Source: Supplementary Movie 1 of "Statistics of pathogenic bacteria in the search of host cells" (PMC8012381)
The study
The authors use time-lapse microscopy and mathematical modelling to measure how Salmonella enterica serovar Typhimurium moves close to a surface, with and without human T84 colonic epithelial cells, and how it comes to encounter these cells.

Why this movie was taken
It is one of a set of example recordings of bacterial motion near the bottom glass coverslip; each of the first three highlights one bacterium. No host cells are named for this movie; the set illustrates the experiments without them, done with wild-type strain SL1344 in DMEM at 37 °C under a liquid layer about 4 mm high. Imaging is phase contrast at 40×, single panel, with no fluorescent marker. The white circle and white line appear to mark the highlighted bacterium and its tracked path (the paper does not explain the overlay). Methods give 35 frames per second, a field of about 224 × 167 µm and about 0.32 µm per pixel. No clock or scale bar is visible in the first and last frames; the file seems to show each image twice, so playback timing is uncertain.

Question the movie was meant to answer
What path does an individual bacterium follow when it moves close to a surface?

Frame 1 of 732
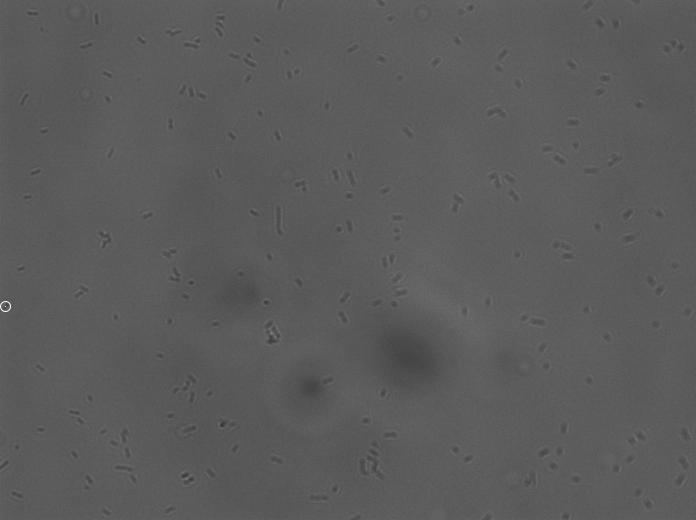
Salmonella Typhimurium swims by rotating helical flagella spread over its rod-shaped body. From other work, counterclockwise rotation gathers them into a bundle that pushes the cell forward, and motors switching to clockwise loosen the bundle and reorient the cell. Near a wall, hydrodynamic interactions and steric contact keep a swimmer close to the surface, and drag on the counter-rotating body and bundle bends its path into an arc. This matters for infection, because a bacterium held near a surface scans it in two dimensions and can meet an epithelial cell. With apparently no host cells here, the experiment asks what path the surface alone imposes.

The population already sits densely at the glass, with well over a hundred sharply focused rods, mostly about 2–4 µm long. Many lie singly, while end-to-end pairs are probably dividing or newly divided sisters, and a few cells form small clumps. One cell about 10 µm long has probably grown without separating. Compact dots may be rods tilted or standing on end, and faint rings are probably cells above the focal plane. The circled bacterium is at the field's edge with no path yet. Phase contrast does not resolve flagella, and one frame cannot separate swimmers from attached cells.

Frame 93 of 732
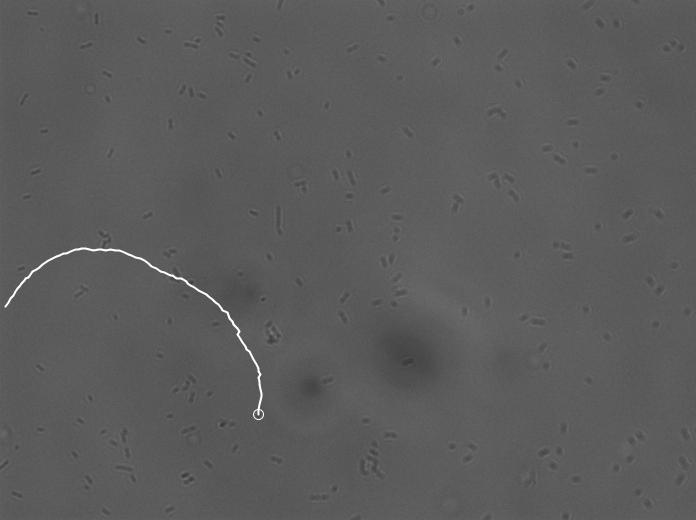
The highlighted Salmonella swims near the glass in a smooth, one-handed arc, the path expected when a wall bends a swimmer's course. It covers roughly 120 µm and turns through about 145°, always clockwise as displayed, giving a radius near 45–50 µm. In other work the same strain also follows right-handed curves on glass [PMC3406100], though the image orientation is not given here and handedness alone does not prove the mechanism.

Its progress is nearly uniform, about 42 µm/s, with no stop or sharp reversal, so its flagellar bundle probably stayed together without a strong tumble. Small jags may be body wobble or tracking error.

The swimmer passes within several micrometres of a small clump without an obvious deflection. Most other rods, including the elongated cell and larger clumps, hold their positions, so they are probably attached or non-swimming; a minority appear or vanish as swimmers passing through.

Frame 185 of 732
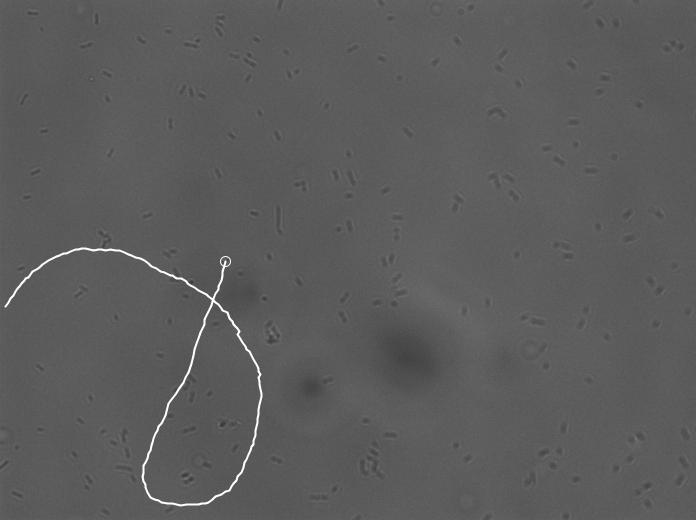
The highlighted Salmonella keeps swimming without a visible stop, but the surface no longer bends its path uniformly. It first continues the clockwise arc and tightens it into a hairpin, turning roughly 200° within a loop about 40 µm wide. It then runs nearly straight for about 60 µm and crosses its own earlier track. Its speed dips slightly around the turn, then surges briefly to about 65–70 µm/s early in the straight run before settling near 50 µm/s.

The sharp corner at the end of the loop is probably a brief, partial loosening of the flagellar bundle, since wall drag alone should give a smoother bend. A faster and straighter course together may mean the cell sits slightly farther from the glass, where wall drag both slows and bends it less; its height is not measured.

The surge comes as it passes through or just above a group of stationary rods, with only a small jog, so they neither trap nor slow it. The hairpin mostly encloses new glass and meets the earlier path only where the two cross.

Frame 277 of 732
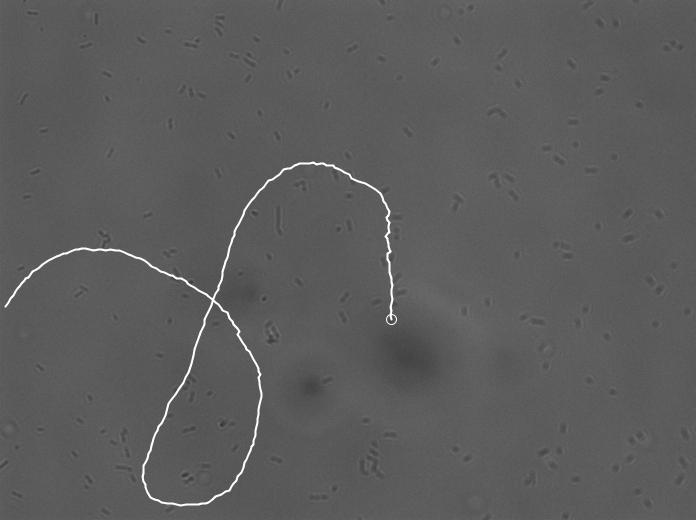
The highlighted Salmonella comes off its straight run and bends clockwise again, so the wall probably still steers it: the straight stretch was an interruption, not an escape from the surface. It turns through about 170° over roughly 110 µm. The bend has a radius of about 25 µm, tighter than the first arc, perhaps because the cell now swims closer to the glass, where drag on the counter-rotating body and bundle is stronger.

Its speed is less uniform than before. It slows to about 30 µm/s as it brushes a stationary rod past the crest of the arch, rebounds to about 50 µm/s, then slows again along a row of stationary rods, where its track turns sharply and becomes jagged. It drops to nearly a standstill for about a tenth of a second beside a pair of rods, then resumes 45 µm/s on a nearly straight course. Contact with those rods is a likely cause of both dips, though a brief loosening of the flagellar bundle or tracking interference could contribute. The neighbouring rods stay in place, and the swimmer is not captured.

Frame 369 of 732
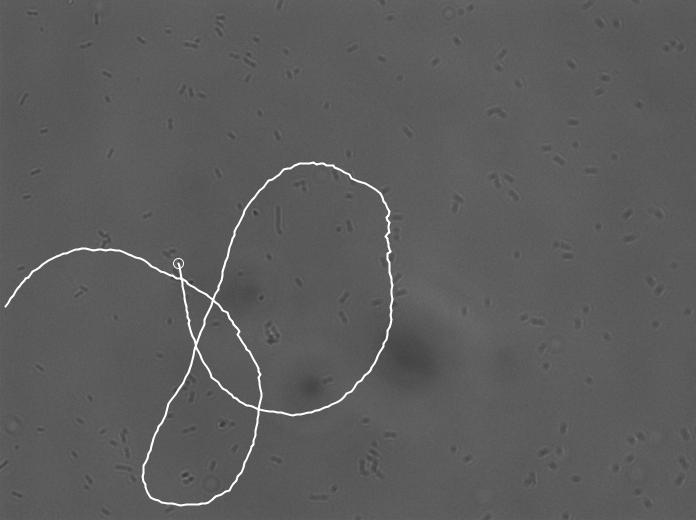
The highlighted Salmonella keeps bending clockwise and closes a full loop about 65 µm wide and 80 µm long, so the wall's steering again dominates its path. It turns through roughly 170° over about 115 µm, mostly on a radius near 35 µm, between those of its first and last arcs. Every broad bend has had the same handedness, which random tumbles would be unlikely to produce; the varying radius may reflect changes in the cell's height or tilt, neither measured here.

It swims steadily at about 38–45 µm/s. Without a stop or sharp corner, the flagellar bundle probably stayed intact. The track is smooth again away from the stationary rods, supporting contact or tracking interference as the cause of the earlier jags.

The swimmer crosses its own track three times, and about a third of this stretch lies within 5 µm of its earlier path; the rest is new glass.

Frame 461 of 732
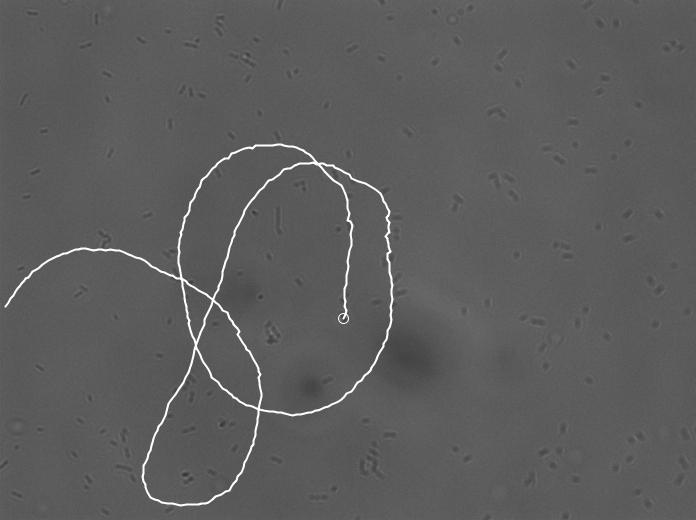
The wall keeps steering the highlighted Salmonella, which starts a second lap offset from the first rather than closing into a repeating orbit. It turns clockwise by about 190° over roughly 125 µm, with a bend radius near 27–30 µm, crosses its earlier arch once, then runs back 12–15 µm inside its previous descending path. Small changes in orientation or height probably shift each lap, so the bacterium scans a neighbouring strip of mostly new glass.

It swims at about 40–45 µm/s through the bend, then speeds up briefly to about 55 µm/s as its course straightens. A sharper corner past the crest costs no obvious speed, so any loosening of the flagellar bundle there was brief or slight.

Its track jogs as it passes over stationary rods but does not slow, so a close pass does not always hinder a swimmer: it may clear some rods and touch others. The circle now overlies another stationary rod, but there is no sign yet of a stop.

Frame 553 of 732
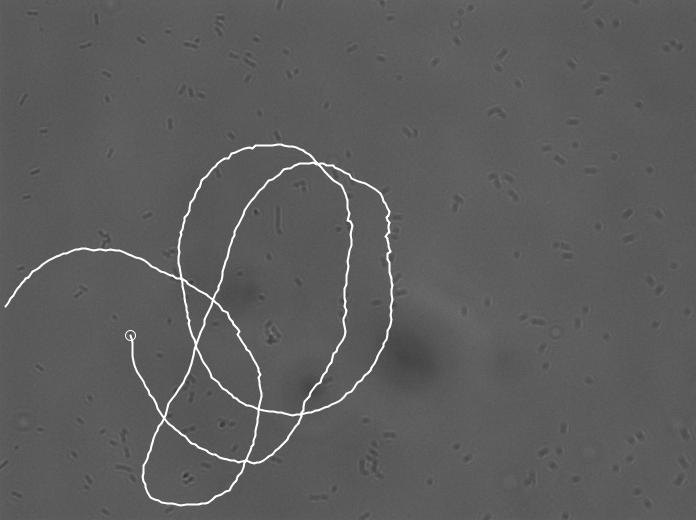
The wall carries the highlighted Salmonella around the far end of its second lap, but the loop has drifted about 15–20 µm from the first, so the bacterium is again reaching new glass. It turns clockwise by roughly 170° over about 120 µm, crosses its own track three times, and ends on surface it had not yet visited.

It swims at about 45 µm/s as it leaves the stationary rod it overlapped, slows to about 33–35 µm/s through the tightest part of the bend, then returns to about 50 µm/s as its course opens. No stationary rod lies within about 5 µm of that slowest point, so contact is unlikely there. Swimming closer to the glass would probably produce both the slowing and the tight turn, because the added drag slows the cell and bends its path more; brief flagellar bundle loosening could do the same.

The swimmer did not stick to that rod, and its neighbours remain in place, so close passes still have not ended its search.

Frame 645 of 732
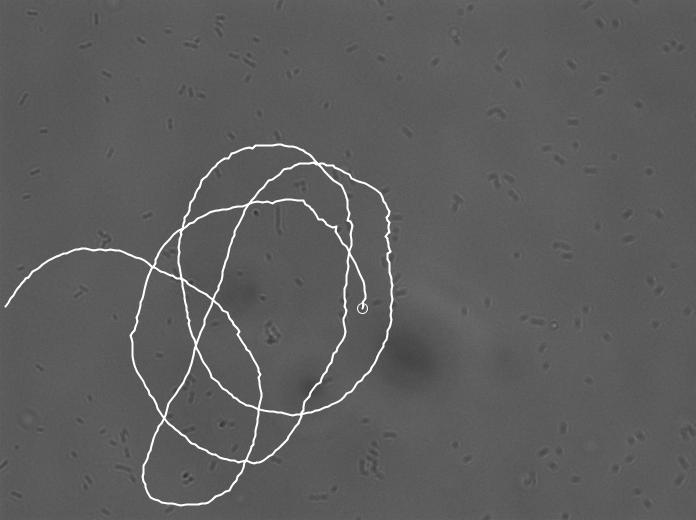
The wall bends the highlighted Salmonella into a third, offset lap, which now mixes new glass with much that it has already scanned. The bacterium turns clockwise by about 180° over roughly 120 µm, with an average radius near 35–40 µm. It climbs outside its earlier laps, crests mostly 8–18 µm inside them, crosses its own track four times and ends between its two previous descending paths.

It swims at about 41–50 µm/s until past the crest. It then slows to about 26–30 µm/s along a jagged stretch as it closes on a compact stationary cell, turns sharply where it meets that cell, and recovers to about 50 µm/s. Contact, possibly off-centre, would explain the corner, the slowing and the quick recovery together. A brief, partial loosening of the flagellar bundle remains possible, because slowing begins several micrometres before the cell; on its second lap the swimmer passed over the neighbouring rod, 3–4 µm away, without slowing. It crosses one end of the elongated cell with only a tiny jog and is not captured.

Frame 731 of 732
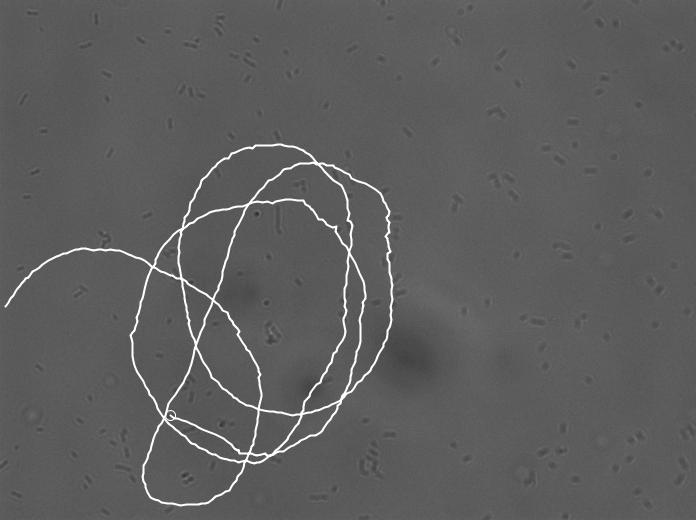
The wall brings the highlighted Salmonella around the far end of its third lap, close beside its second. It turns clockwise by a net 115–120° over roughly 95 µm and finishes beside an earlier crossing of its own track. More than half of this stretch lies within 5 µm of glass it has already passed over.

It swims at about 40 µm/s at first, then slows gradually to about 33 µm/s through the bend, well before any rod is close; nearness to the glass may add drag there. It then almost halts for roughly a fifth of a second on reaching a single stationary rod, turns a small sharp corner, and leaves at about 45–50 µm/s on a nearly straight course. The place and abruptness make contact with that rod a likely cause of the halt, though brief loosening of the flagellar bundle or tracking interference is possible. The rod was there from the start, and the swimmer does not stay with it.

Over the movie it swims about 0.9 mm yet ends only about 65 µm from its start, without lasting capture or reversal. Same-handed, drifting loops thus give thorough local search but slow spread, and the straighter stretches probably help shift the search to new surface.

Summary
Salmonella swims by pushing with a rotating flagellar bundle. Near glass, drag on the bundle and counter-rotating body probably bends its path; neither flagella nor swimming height is resolved. Times use the study's own speed plot of this track, about 0.03 s per frame.

The highlighted bacterium enters on a broad clockwise arc (0–2.8 s), tightens into a sharp-cornered hairpin, then surges to about 65–70 µm/s on a nearly straight run of about 70 µm (around 4.5–6 s). It bends clockwise again and closes a full loop by 11 s. A second, displaced lap reaches fresh glass by 16.6 s, and a third largely revisits scanned ground by 21.9 s. It swims about 0.9 mm, averaging 42–43 µm/s, yet ends only about 65 µm from its start. It slows in several bends and twice almost halts beside stationary rods, near 7.7 s and 21.3 s, but recovers each time without visible reversal or lasting capture. Most surrounding rods stay in place, while a minority appear or vanish, probably as swimmers passing through the focal plane.

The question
This bacterium follows drifting, same-handed loops, with bend radii mostly about 20–50 µm, interrupted by straighter runs and occasional sharp corners. Averaged over the whole track its turning gives a radius near 40 µm, close to the median of about 39 µm reported for single, non-dividing Salmonella on glass [PMC9325389]. Frames 93 and 185 show the first arc, hairpin and straight run; frame 369 shows the closed loop; frames 461–731 show later laps shifting and overlapping. The looping keeps its search local, while drift and straighter runs reach new surface.

The movie answers clearly for this individual but only partly for the population. Companion recordings highlight a nearly straight swimmer and a counterclockwise one, so clockwise circling is only one of the paths taken. The movie also cannot prove the mechanism, since height is unmeasured, or show how host cells would change the path.

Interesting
Tighter bends tend to coincide with slower swimming, and the fastest stretch is nearly straight. Closer approach to the glass would do this; random changes in swimming height are expected to change the curve radius [PMC3406100]. The deepest slowdowns, however, all fall within about 3 µm of stationary rods, although other close passes cost no speed. I am moderately confident in both associations and unsure of the causes, and the tracking may be disturbed near rods. Three-dimensional tracking with fluorescently labelled flagella, across many cells, could separate these.

The swimmer circles for about 22 s without an obvious strong tumble, although wild-type Salmonella normally tumbles in bulk fluid. Surfaces suppress tumbling in E. coli [PMC5082759], and a Salmonella virulence regulator, HilD, promotes smooth swimming [PMC7806825]; this cell may also simply have a low tumble rate. Confidence is low with one cell. Comparing tumble rates near and far from glass, alongside a smooth-swimming *cheY* mutant, would test this.

Most rods stay still while others swim. They may be attached, or lack working flagella; Salmonella is known to vary in flagellin expression between cells [PMC8546535]. I am confident in the coexistence but not the cause. A flagellin reporter combined with gentle flow would distinguish non-flagellated cells from attached ones.

